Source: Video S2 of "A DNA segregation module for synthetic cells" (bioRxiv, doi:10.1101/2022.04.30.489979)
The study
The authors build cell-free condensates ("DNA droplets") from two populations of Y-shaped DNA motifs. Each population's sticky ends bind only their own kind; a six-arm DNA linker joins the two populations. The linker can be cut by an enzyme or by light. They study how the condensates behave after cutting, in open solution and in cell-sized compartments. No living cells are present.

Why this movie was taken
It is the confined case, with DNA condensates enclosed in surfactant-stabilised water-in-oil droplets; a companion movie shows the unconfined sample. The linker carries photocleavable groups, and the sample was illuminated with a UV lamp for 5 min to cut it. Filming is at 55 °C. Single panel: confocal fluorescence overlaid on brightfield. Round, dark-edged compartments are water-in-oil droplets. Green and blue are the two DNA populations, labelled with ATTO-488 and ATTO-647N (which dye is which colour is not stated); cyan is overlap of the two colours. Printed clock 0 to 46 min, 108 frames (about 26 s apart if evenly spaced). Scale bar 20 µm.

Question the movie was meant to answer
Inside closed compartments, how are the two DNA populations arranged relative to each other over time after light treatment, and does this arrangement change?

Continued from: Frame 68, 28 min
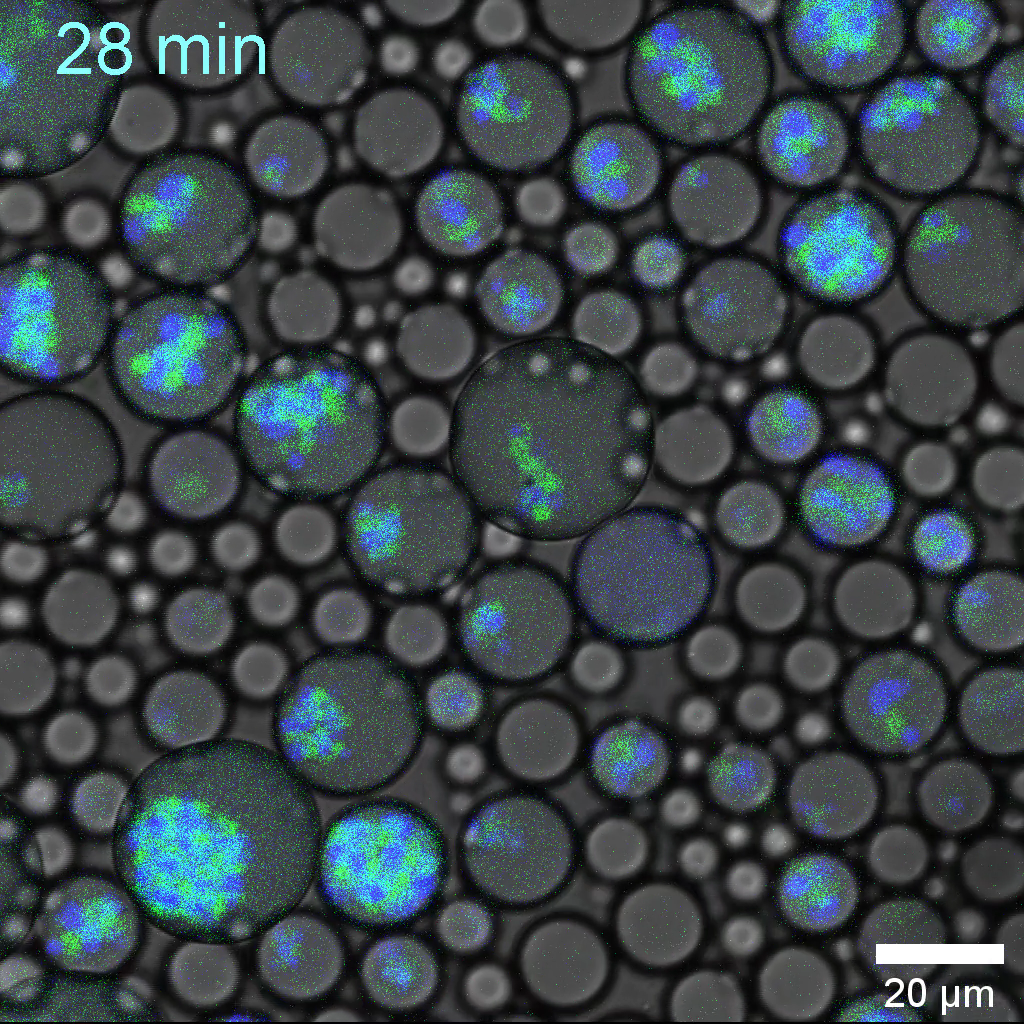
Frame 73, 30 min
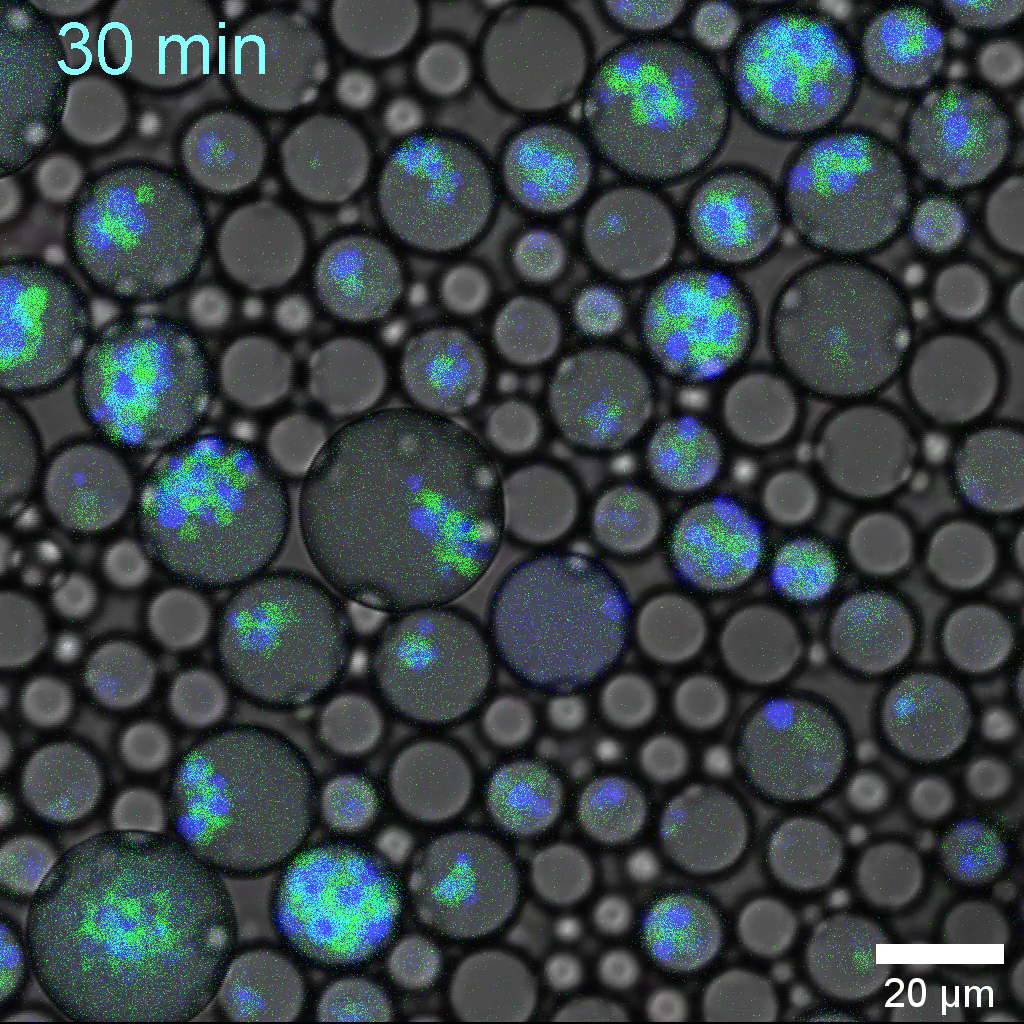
The two populations keep their touching patchwork in most compartments, and one population's domains are clearly round. In the nearly filled compartment and in a similarly full one on the far side of the largest compartment, compact spots a few micrometres wide sit in a matrix of the other population and overlap. Round spots fit domains that relax like a slow liquid under interfacial tension, although growth over these two minutes is not measurable.

In the largest compartment, the narrow chain widens into a looped body, thins and fades, then returns as a bulky cluster at the wall. The chain was therefore probably a slice through a wider clump, so it was weak evidence for slow relaxation.

The compartment with diffuse signal briefly shows bodies of opposite populations on opposite walls, then side by side. Here some unlike bodies probably move independently, having lost their cross-bridges or never been joined; a connection outside the section remains possible. Elsewhere, unlike domains still travel together, consistent with residual adhesion.

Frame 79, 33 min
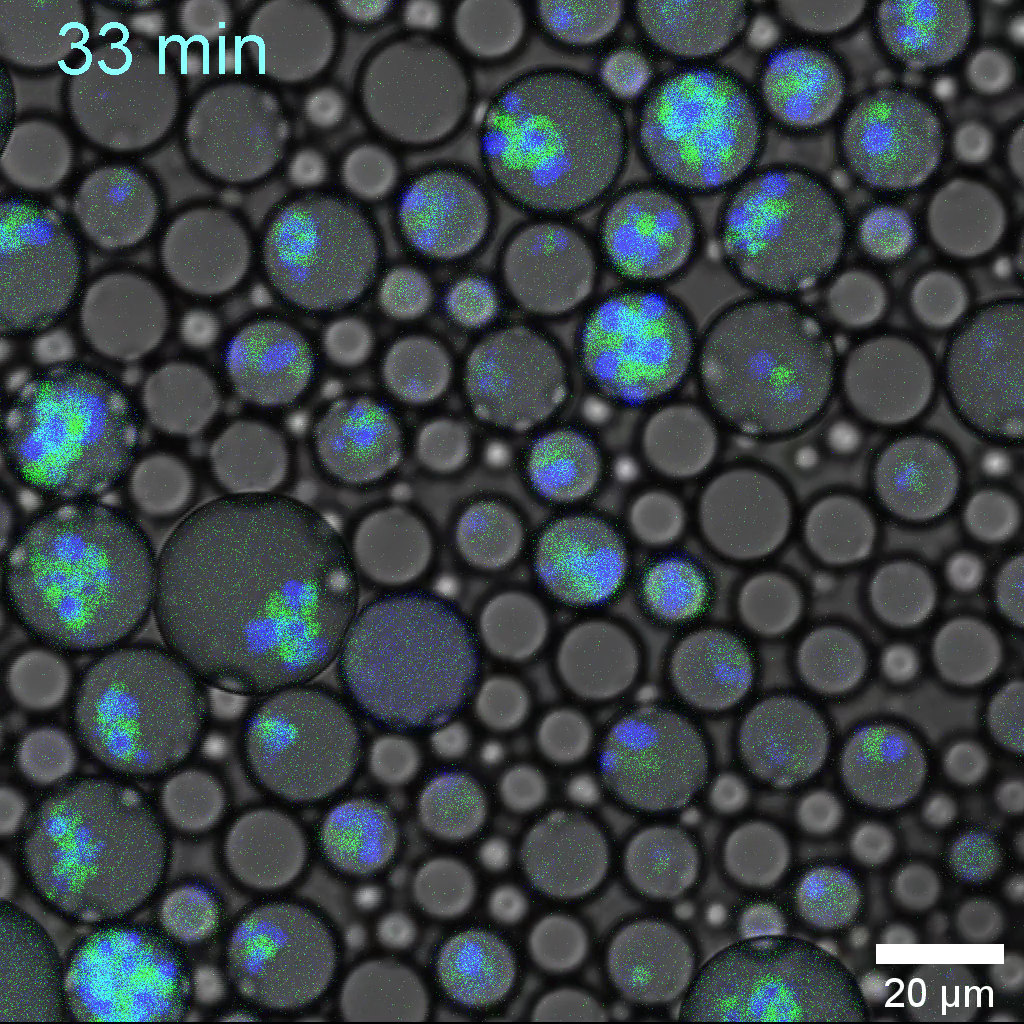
The two populations have sorted into distinguishable domains in most compartments, yet the domains still travel as touching clusters. Growth within these three minutes is barely above the scatter, but it continues a slow trend: in the full compartment on the far side of the largest one, the distance over which composition stays alike has risen from about 2.3 µm at 26 to 28 min to about 2.6 µm now. In the largest compartment the condensate leaves focus and returns twice, ending as a compact cluster in which rounded domains of one population border a patch of the other and overlap. The full compartment still holds rounded spots, which strengthens the slow-liquid reading at 30 min. The other population looks more irregular and fills the spaces between spots, perhaps because it differs in amount, fluidity or interfacial tension.

Some smaller compartments show just two or a few domains side by side, as a small enclosed DNA pool might produce, although one section can miss others. In the compartment with diffuse signal, unlike patches appear together at the wall, then one appears alone elsewhere before both leave focus. This again suits several small, mobile bodies, though not proof that they are unlinked.

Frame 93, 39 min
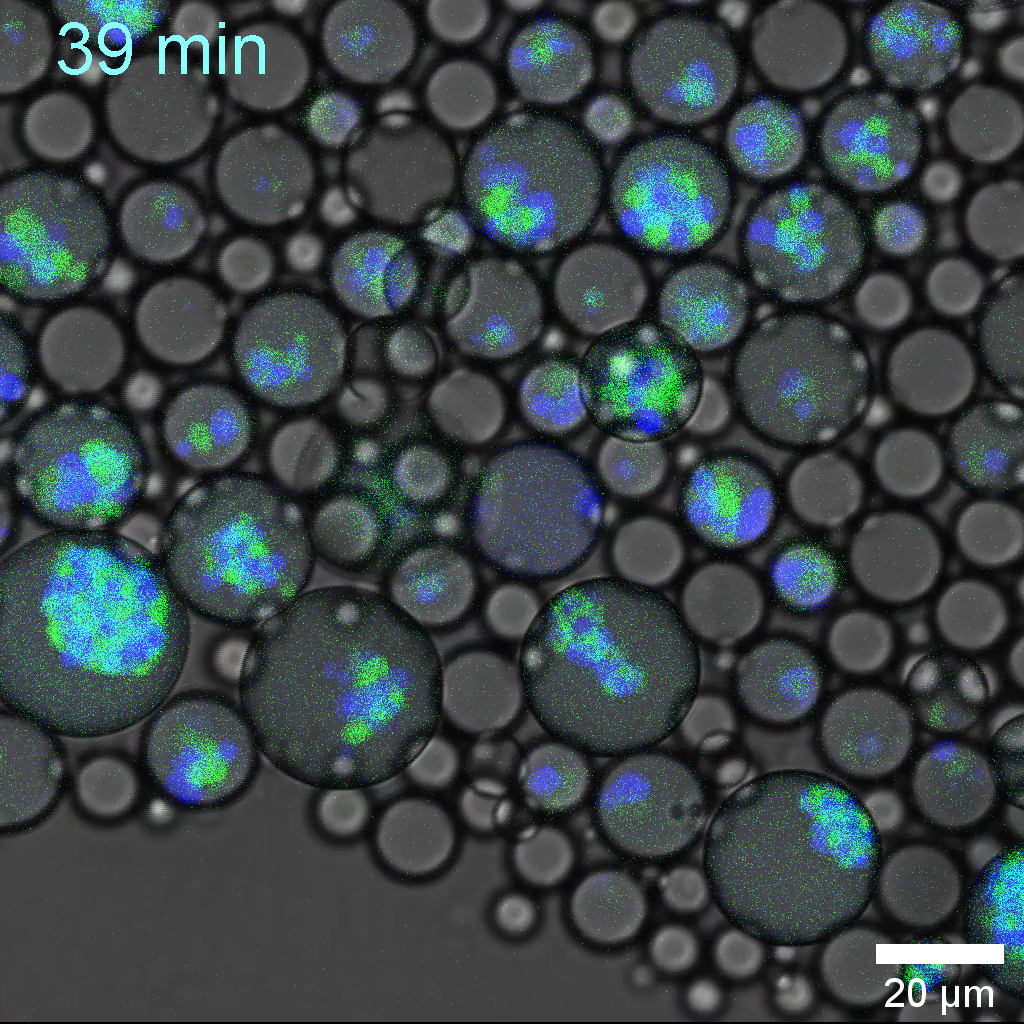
The two populations stay sorted but attached, and their domains are slowly coarsening. The two nearly filled compartments in view throughout keep rounded domains of one population set in irregular regions of the other and overlap. Their apparent sizes fluctuate between moments, but the distance over which composition stays alike rises by about a tenth, from roughly 2.6 to between 2.8 and 2.9 µm, and in one of them the overlap between populations also falls. Like domains therefore still exchange DNA or fuse, though slowly, while residual adhesion may preserve contacts between unlike ones.

One smaller compartment ends with a band of one population between two domains of the other. Coarser domains appeared and blurred several times earlier, so this single view owes something to a favourable section.

In the largest compartment, the condensate fades, then returns as an elongated, lobed patchwork. The compartment with diffuse signal again shows patches at changing wall positions, retaining its unincorporated pool.

The compartment layer also rearranges: one nearly filled compartment now overlaps its neighbours, apparently raised out of the layer. Its sudden loss of overlap between populations therefore probably reflects a different section, not rapid demixing. A large newcomer keeps a fine, strongly overlapping mosaic, showing that sorting looks uneven across compartments.

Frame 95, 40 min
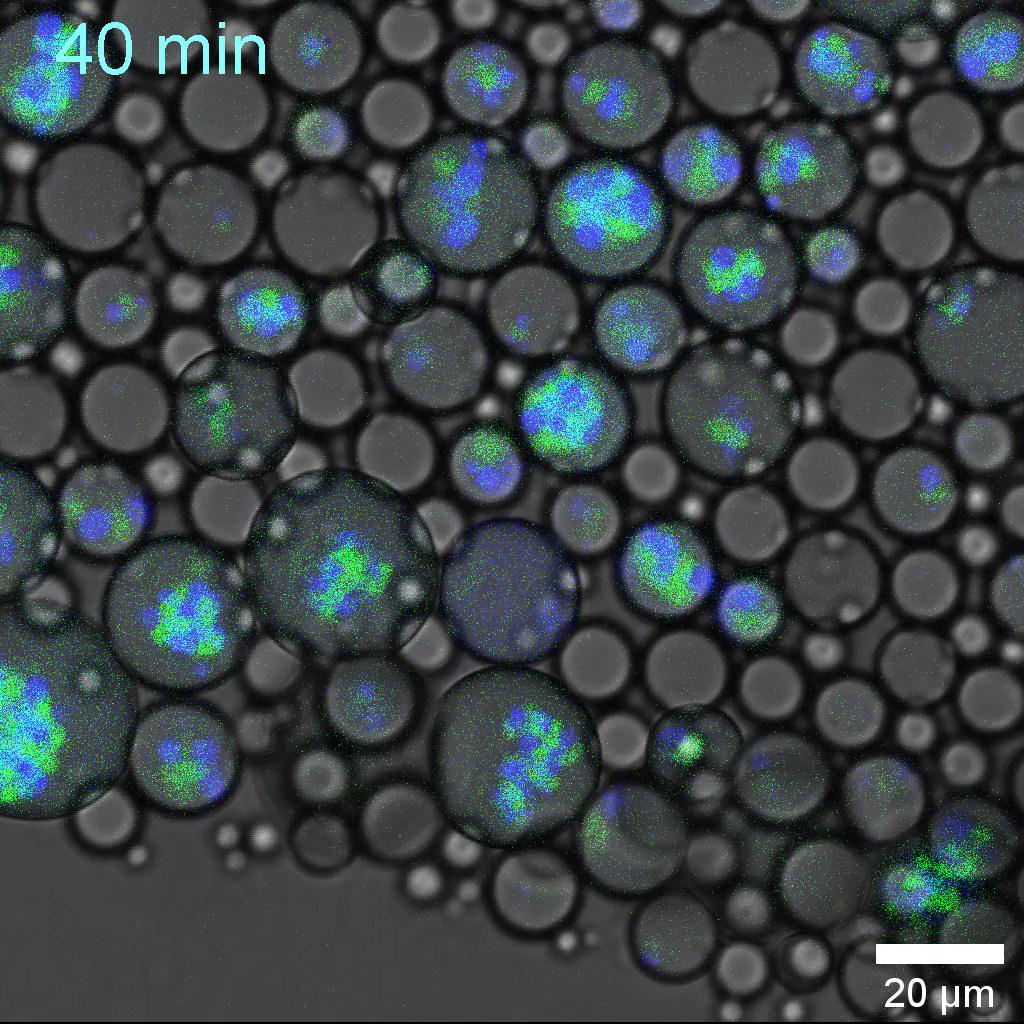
The two populations remain sorted but mostly attached, and one doubtful observation resolves. The nearly filled compartment that had ridden up out of the layer settles back among its neighbours, and strong overlap between populations returns at once. This supports the section explanation for its sudden loss and shows that apparent overlap depends partly on which depth of a patchwork is sampled.

DNA-poor compartments probably sort into fewer pieces. Below the compartment with diffuse signal, one compartment first shows a single patch, then compact bodies of opposite populations side by side, then fainter patches near its wall. Complete detachment is possible here, though contact outside the section cannot be excluded. A small compartment keeps one population capping the other, so a limited DNA pool may need few fusions to reach a two-domain state.

In the large compartments, condensates change from elongated to branched or lobed outlines within this minute, but unlike domains still move together. This probably reflects tumbling plus residual adhesion, with no measurable coarsening.

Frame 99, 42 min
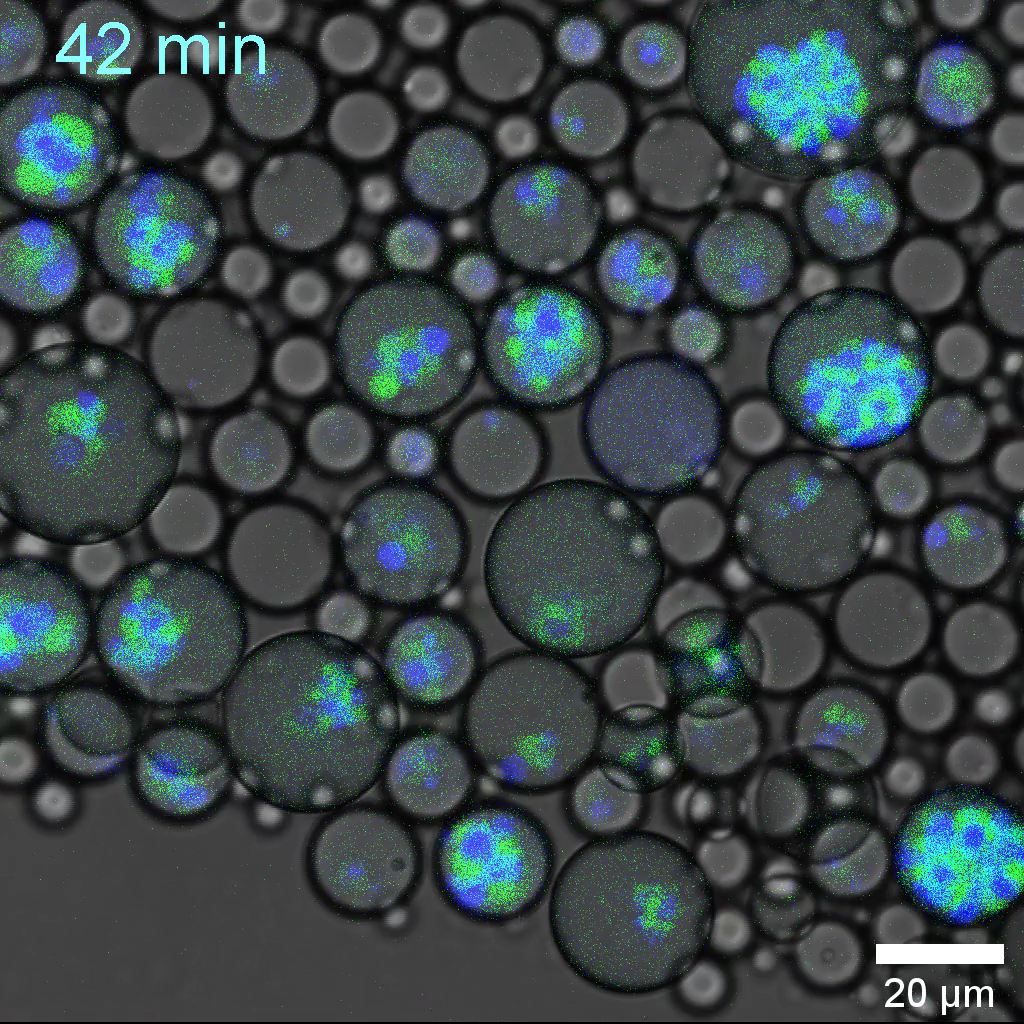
The two populations remain demixed but attached, and both now seem able to form rounded domains. In the large compartment beside the nearly filled one, the condensate goes from an elongated patchwork to a body showing mostly one population, then to a bead-like row of alternating domains. The population I called irregular at 33 min also forms compact lobes here, so its shape probably depends on packing and local composition as well as its material properties. Beads that round up yet keep touching suggest partial wetting: like motifs cohere strongly, while uncut linkers or another weak attraction hold unlike domains together.

The compartment with diffuse signal briefly shows two bodies of one population on opposite sides of its wall, one alone and one right beside a body of the other population, before they largely leave focus. This strengthens the case for several bodies scattered along the wall, yet the unlike pair may still be attached. Like bodies lying so far apart may rarely meet and fuse.

Newly visible DNA-rich compartments still hold many small domains, so abundant enclosed DNA has not ensured coarse separation by 42 min.

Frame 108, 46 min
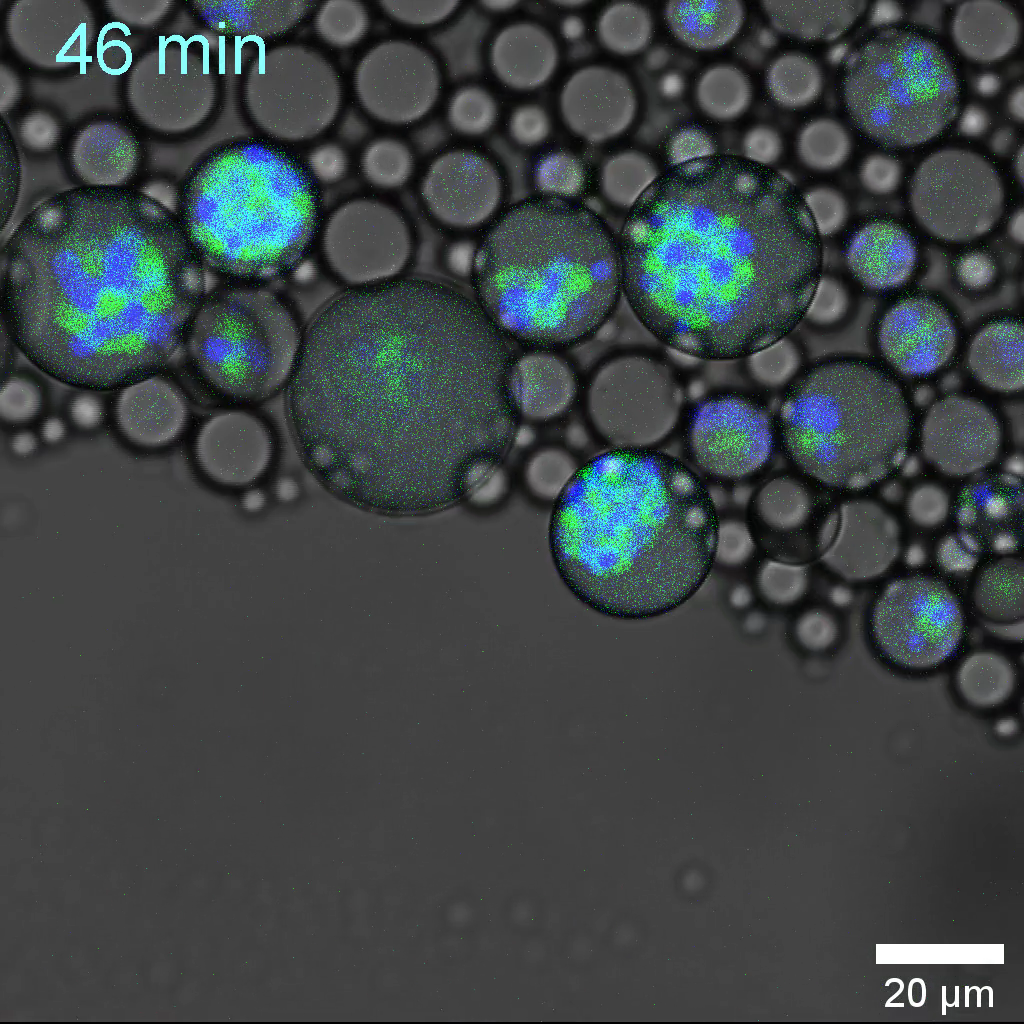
The two populations end the movie demixed but still attached, as patchworks rather than separate condensates. Drift carries most tracked compartments out of view, so 46 min can be compared with the start only across compartments: broad overlap has given way to distinct domains a few micrometres wide, though overlap remains in the fullest ones. Across the field, the distance over which composition stays alike is now about 3.3 µm, against about 2.7 µm near 18 min, so domains have coarsened slowly.

Near the raft's edge, two large compartments hold compact clusters in which rounded domains of one population are set among the other, despite ample free space around them. Crowding alone therefore seems insufficient to keep unlike domains together; uncut linkers or another weak attraction probably do, although dense DNA settling to the compartment floor could also keep them in contact. Slow exchange and fusion would then delay full separation.

In the compartment with diffuse signal, unlike bodies appear side by side at the wall at two positions around 43 min, before it leaves view. At the second, two bodies of one population also lie together in a row with the other, still distinct. Bodies there evidently meet, so slow fusion as well as rare encounters may keep like ones apart.

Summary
In each population, Y-shaped motifs pair through their own sticky ends, building a network whose bonds can probably exchange at 55 °C. The linker joins the two networks, and cutting it should let like motifs regroup within the DNA each compartment encloses. At 0 min both populations overlapped through most of each condensate. Sorting was slight by 6 min and measurable by 12 min: the correlation between the two signals within DNA fell from about 0.75 at 0 min to 0.45 at 12 min and 0.3 at 18 min, when domains a few micrometres wide interlocked. It was about 0.1 to 0.2 near 30 min and close to zero at 38 to 39 min, with later, DNA-rich newcomers somewhat higher. By 24 to 33 min most condensates were patchworks of distinct domains, some of them rounded, as slow liquids would be. From then on the domains stayed mostly in touching clusters but coarsened slowly: the distance over which composition stays alike grew from about 2.7 µm near 18 min to about 3.3 µm at 40 to 46 min. Clusters tumbled and left focus within minutes while keeping their texture, so they behaved as cohesive bodies. Residual linkers or other weak adhesion, together with slow exchange and fusion, probably kept separation incomplete.

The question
The arrangement does change: largely shared condensates become patchworks in which each population holds its own domains, but unlike domains usually remain in contact. No compartment can be followed from start to finish, but overlapping tracks agree. One DNA-rich compartment stayed in view from 0 to 27 min while its signal correlation fell from about 0.7 to near zero; two nearly filled ones, seen for about 13 to 15 min each between 25 and 43 min, coarsened from about 2.3 to 2.8 µm and from about 2.5 to 3.1 µm. A single section can miss contacts, and stacked domains can look mixed, as in the fullest compartments. Without an uncut control here, and with the timing of the lamp relative to 0 min not stated, I cannot attribute the sorting to cleavage from this movie alone. In the unconfined companion movie the populations sort within the first minutes of its clock, yet unlike domains also still touch at its end, at 6 min. Contact is thus not peculiar to confinement; whether confinement slows sorting is uncertain, because the two clocks may not start at the same point.

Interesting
1. Unlike domains stay clustered despite ample free space at 46 min. This suggests adhesion that outlasts sorting, or slow detachment; crowding alone seems unlikely, though settling to the compartment floor could help. Confidence is moderate. Varying light dose and linker fraction, measuring cleavage on gels, tilting the sample and filming for longer would separate these. In the paper's vesicle movie, longer heating ends with two round, unlike droplets lying side by side, so further sorting is possible.

2. Some DNA-poor compartments show only two or a few domains (33 to 40 min), while full ones hold many. A small pool may need few fusions to reach a simple arrangement. Confidence is low, because one section misses domains. Three-dimensional stacks could relate total DNA to domain number.

3. One compartment keeps diffuse signal from one population, with several small bodies of both populations at its wall (23 to 43 min), sometimes apart and sometimes touching. It may contain an excess of that population's motif or labelled strands that cannot join the network, and the wall may attract its condensates. I am confident of the diffuse signal but not of its cause. Quantifying both dyes in three dimensions, swapping dyes, photobleaching recovery and changing motif ratios or surfactant would test this.

